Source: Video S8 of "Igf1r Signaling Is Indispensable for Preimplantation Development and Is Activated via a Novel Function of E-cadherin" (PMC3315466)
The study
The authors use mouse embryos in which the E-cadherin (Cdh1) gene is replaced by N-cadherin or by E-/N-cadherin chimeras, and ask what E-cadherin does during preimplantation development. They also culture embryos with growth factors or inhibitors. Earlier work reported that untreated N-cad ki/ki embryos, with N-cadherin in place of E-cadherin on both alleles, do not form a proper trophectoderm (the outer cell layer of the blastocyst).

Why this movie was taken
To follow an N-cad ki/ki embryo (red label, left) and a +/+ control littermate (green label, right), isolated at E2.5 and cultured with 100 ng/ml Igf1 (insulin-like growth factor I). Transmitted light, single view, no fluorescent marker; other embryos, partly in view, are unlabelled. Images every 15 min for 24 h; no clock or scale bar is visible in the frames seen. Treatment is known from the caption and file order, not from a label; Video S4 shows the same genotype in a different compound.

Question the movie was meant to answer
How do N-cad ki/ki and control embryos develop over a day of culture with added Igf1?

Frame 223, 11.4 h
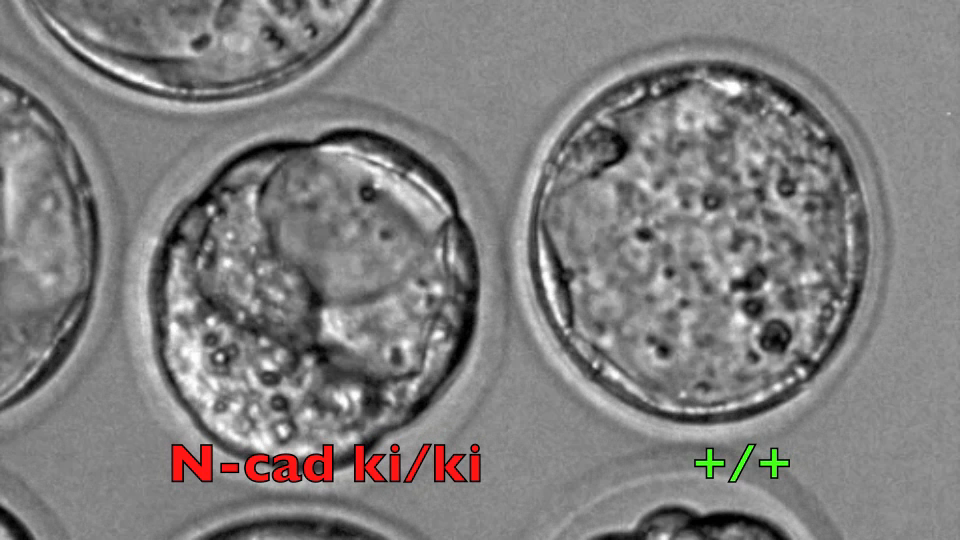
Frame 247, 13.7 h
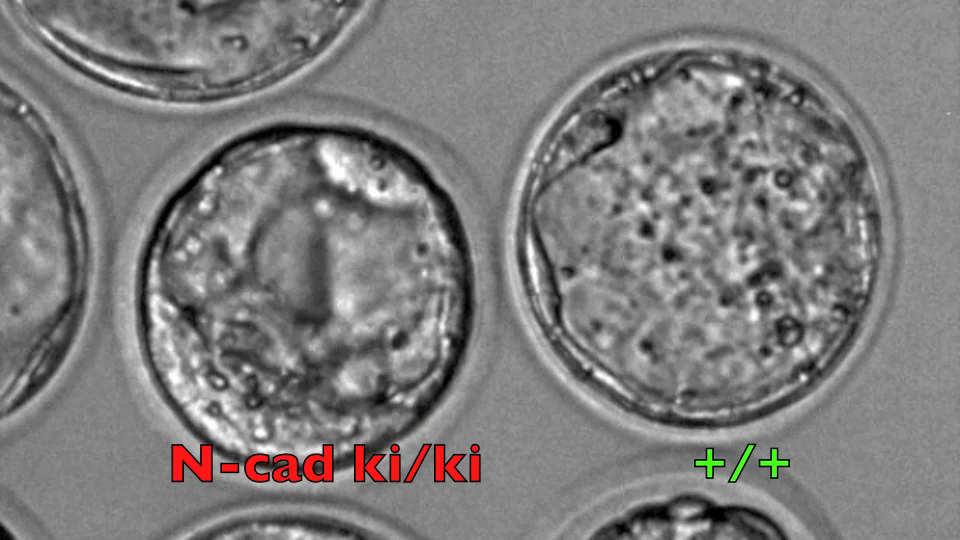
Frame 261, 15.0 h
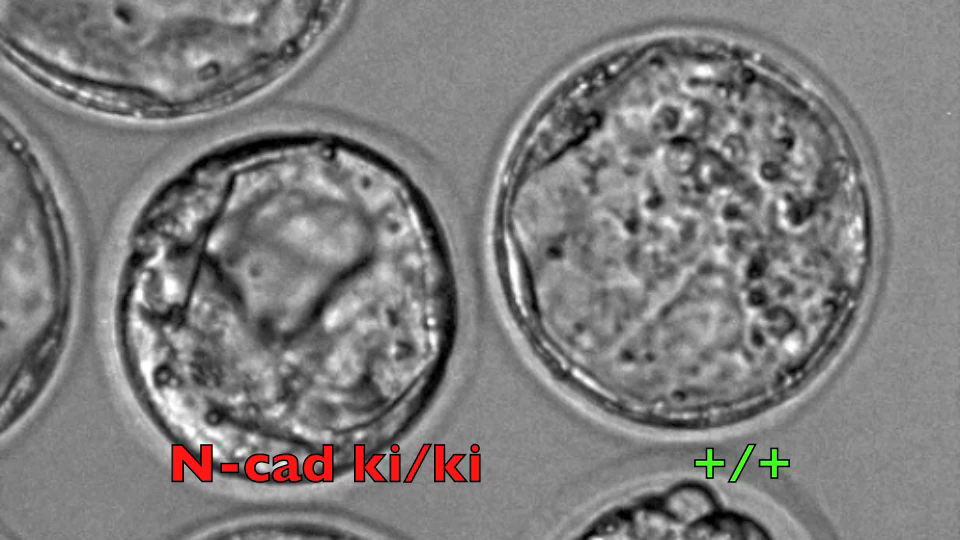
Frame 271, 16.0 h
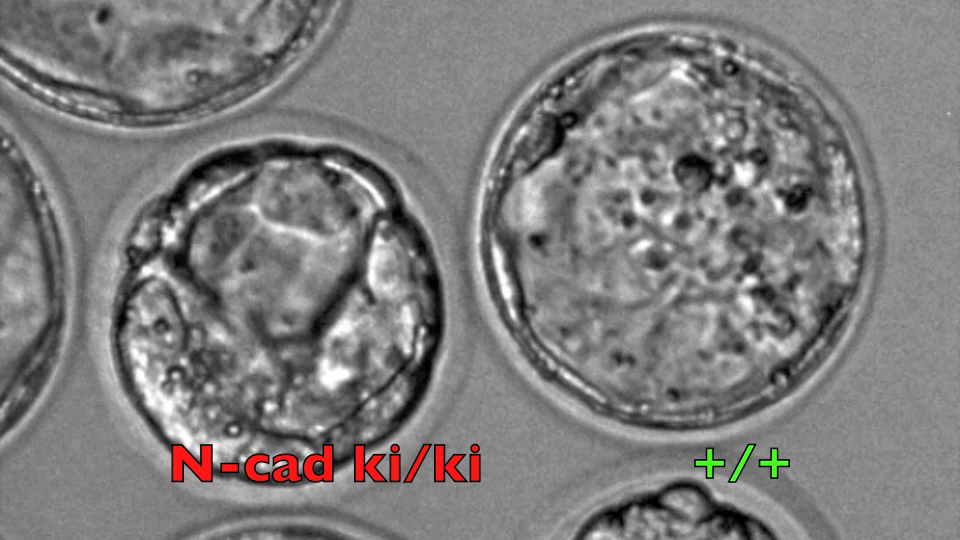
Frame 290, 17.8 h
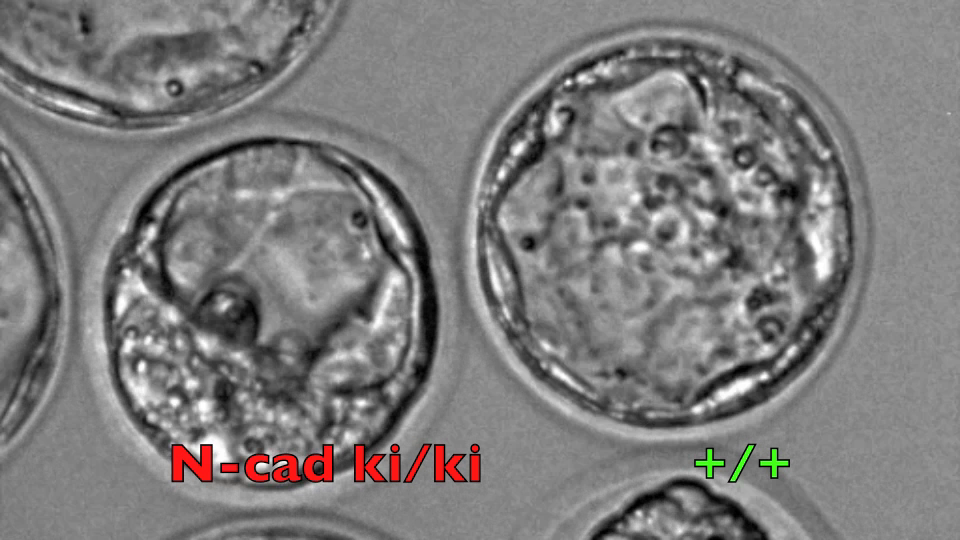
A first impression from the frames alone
A rounded side compartment becomes a septated space and then one angular central cavity without visible volume loss. Seen: the compartment is round and sharp-edged to about 12.9 h. By 13.7-14.4 h a dark vertical border divides it, with bright thick cells at its outer end. By 15.0 h the border is gone and one space fits angularly between granular cells, while the embryo keeps its size. Inference: this could be fusion of two pockets, retraction of a cell fold, or a giant intracellular vacuole opening into an extracellular lumen. The round-to-angular change would fit the last idea, because vacuoles round up whereas intercellular spaces take the shapes of neighbouring cells. If so, the adhesion-altered embryo would make its blastocoel through a vacuole-first route. Rotation or focus could also move the border out of view.

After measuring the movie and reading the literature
Ordinary blastocyst cavity, probably seen from changing angle
The fluid space in this one rescued mouse embryo looks round, then split, then angular; it already had corners and several cells around it when first seen, so it is most likely a normal cavity between cells and not a giant vacuole bursting open, though why the dividing border vanished is untested.

What cannot be settled comes first. One embryo shows one event (1 of 1), in transmitted light and without z-stacks, so the cause of the border's loss is untested.

A mouse embryo hollows out when outer cells pump fluid into the gaps between cells; small pockets form and merge into one blastocoel. The first reader asked whether an N-cad ki/ki embryo rescued with Igf1 instead blows up a giant vacuole inside one cell and then opens it.

The images are there. A dark border crosses the clear space in two distinct images (249, 253), with two bright bodies at its outer end, and by 263 the space is angular. The embryo does not shrink meanwhile: its radius is 169, 170, 172, 173, 174, 173 px, then 171 and 169 afterwards. The same measurement catches the control's collapses, 169 to 138 and 201 to 174 px. Only about 54 distinct images exist, so clock times are uncertain up to twofold.

The vacuole idea fails on its premise. When the space first opens (177-191) it is a wedge with sharp corners beside at least two thin cells meeting at a V-shaped junction. That is the shape of a gap between cells. Its left edge does become smooth and convex later, which is what suggested a vacuole.

Why the border came and went is less certain. The match of the whole interior falls from 0.61-0.76 to 0.37-0.43 for five steps, embryos shift across the field, and cell outlines appear face-on afterwards. I favour a tilted view while a wall cell divided, about 60%. Several results go against it: no in-plane rotation beyond 4 degrees, steady rim focus, cavity patches that still match at 0.85-0.86, and a control dip that is shallower and not unique in time. Merging pockets or a retracting fold remain at about 35%.

Of five other movies, none shows the whole sequence and four show parts of it. N-cad ki/ki with iloprost and NcEc with Igf1 grow cavities among cells. A wild-type control has two compartments and later a transient border with polygonal outlines. A ki/+ control loses a clear compartment, which could be a pocket or, less likely, a vacuole.

The paper reports the rescued blastocyst with single stills, not this sequence. Coalescing fluid pockets in normal mouse embryos are published, as are small vacuoles that may feed microlumens. Nothing here supports a new route to the blastocoel.

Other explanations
1. Fusion of two fluid pockets, or retraction of a cell fold or septum, with the view largely unchanged: about 35%. For: border visible then gone without volume loss; cavity patches match through 247-256; two compartments early in the S9 +/+ and a compartment lost in the S3 ki/+. Against: the border appears only after a seemingly single space at 230-244, and the rest of the embryo changes too. It may coexist with a tilt.
2. Giant intracellular vacuole opening into a lumen: about 3%. For: smooth convex left edge at 190-244; vacuolated outer cells reported in untreated NcEc mutants; the smooth clear compartment lost in the S3 ki/+ could itself be read as a vacuole. Against: cornered and apparently multi-cell bordered at 177-191.
3. Focus step alone: about 2%. For: some +/+ decorrelation in the same images. Against: +/+ rim minimum 69-73 and halo 165-168, ki/ki sharpness 2.8-3.1 at 242-266.
4. Repeated frames or splice: repeats are uniform along the movie and the neighbours continue across the event, so unlikely as the cause.

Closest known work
PMC6912163 (opened), nearest: in mouse embryos multiple fluid pockets and microlumens between cells coalesce over 2-3 h into one blastocoel, and cytoplasmic vesicles are secreted into intercellular space. Same: intercellular pockets becoming one cavity. Differs: small early lumens, membrane markers, no cadherin mutant. Left as new: at most a late septum in one Igf1-treated N-cad ki/ki embryo, which is not shown to be a real event.
PMC13287814 (opened): vacuoles several microns wide in human blastoid trophectoderm, suggested to empty into microlumens; much smaller than this compartment.
PMC3315466 (source, opened): Igf1 rescue; no cavity detail.
PMC10656516 (not opened, abstract only): hydraulic microlumens.

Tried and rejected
Hidden collapse: none during the event, a small fall after it. In-plane rotation: none beyond 4 degrees, which neither shows nor excludes tilt. Global focus jump: no jump in +/+ rim profile; no positive control for a focus change was available. Shared +/+ decorrelation: present but not specific, since equal dips come later. Patch tracking was too noisy for a tilt angle and some matches hit the search limit. Rim fits for frames 98-103 were affected by the title fade. Searches found no vacuole-first blastocoel in cadherin mutants; Dumortier 2019, cited in PMC6912163, was not returned and not read.

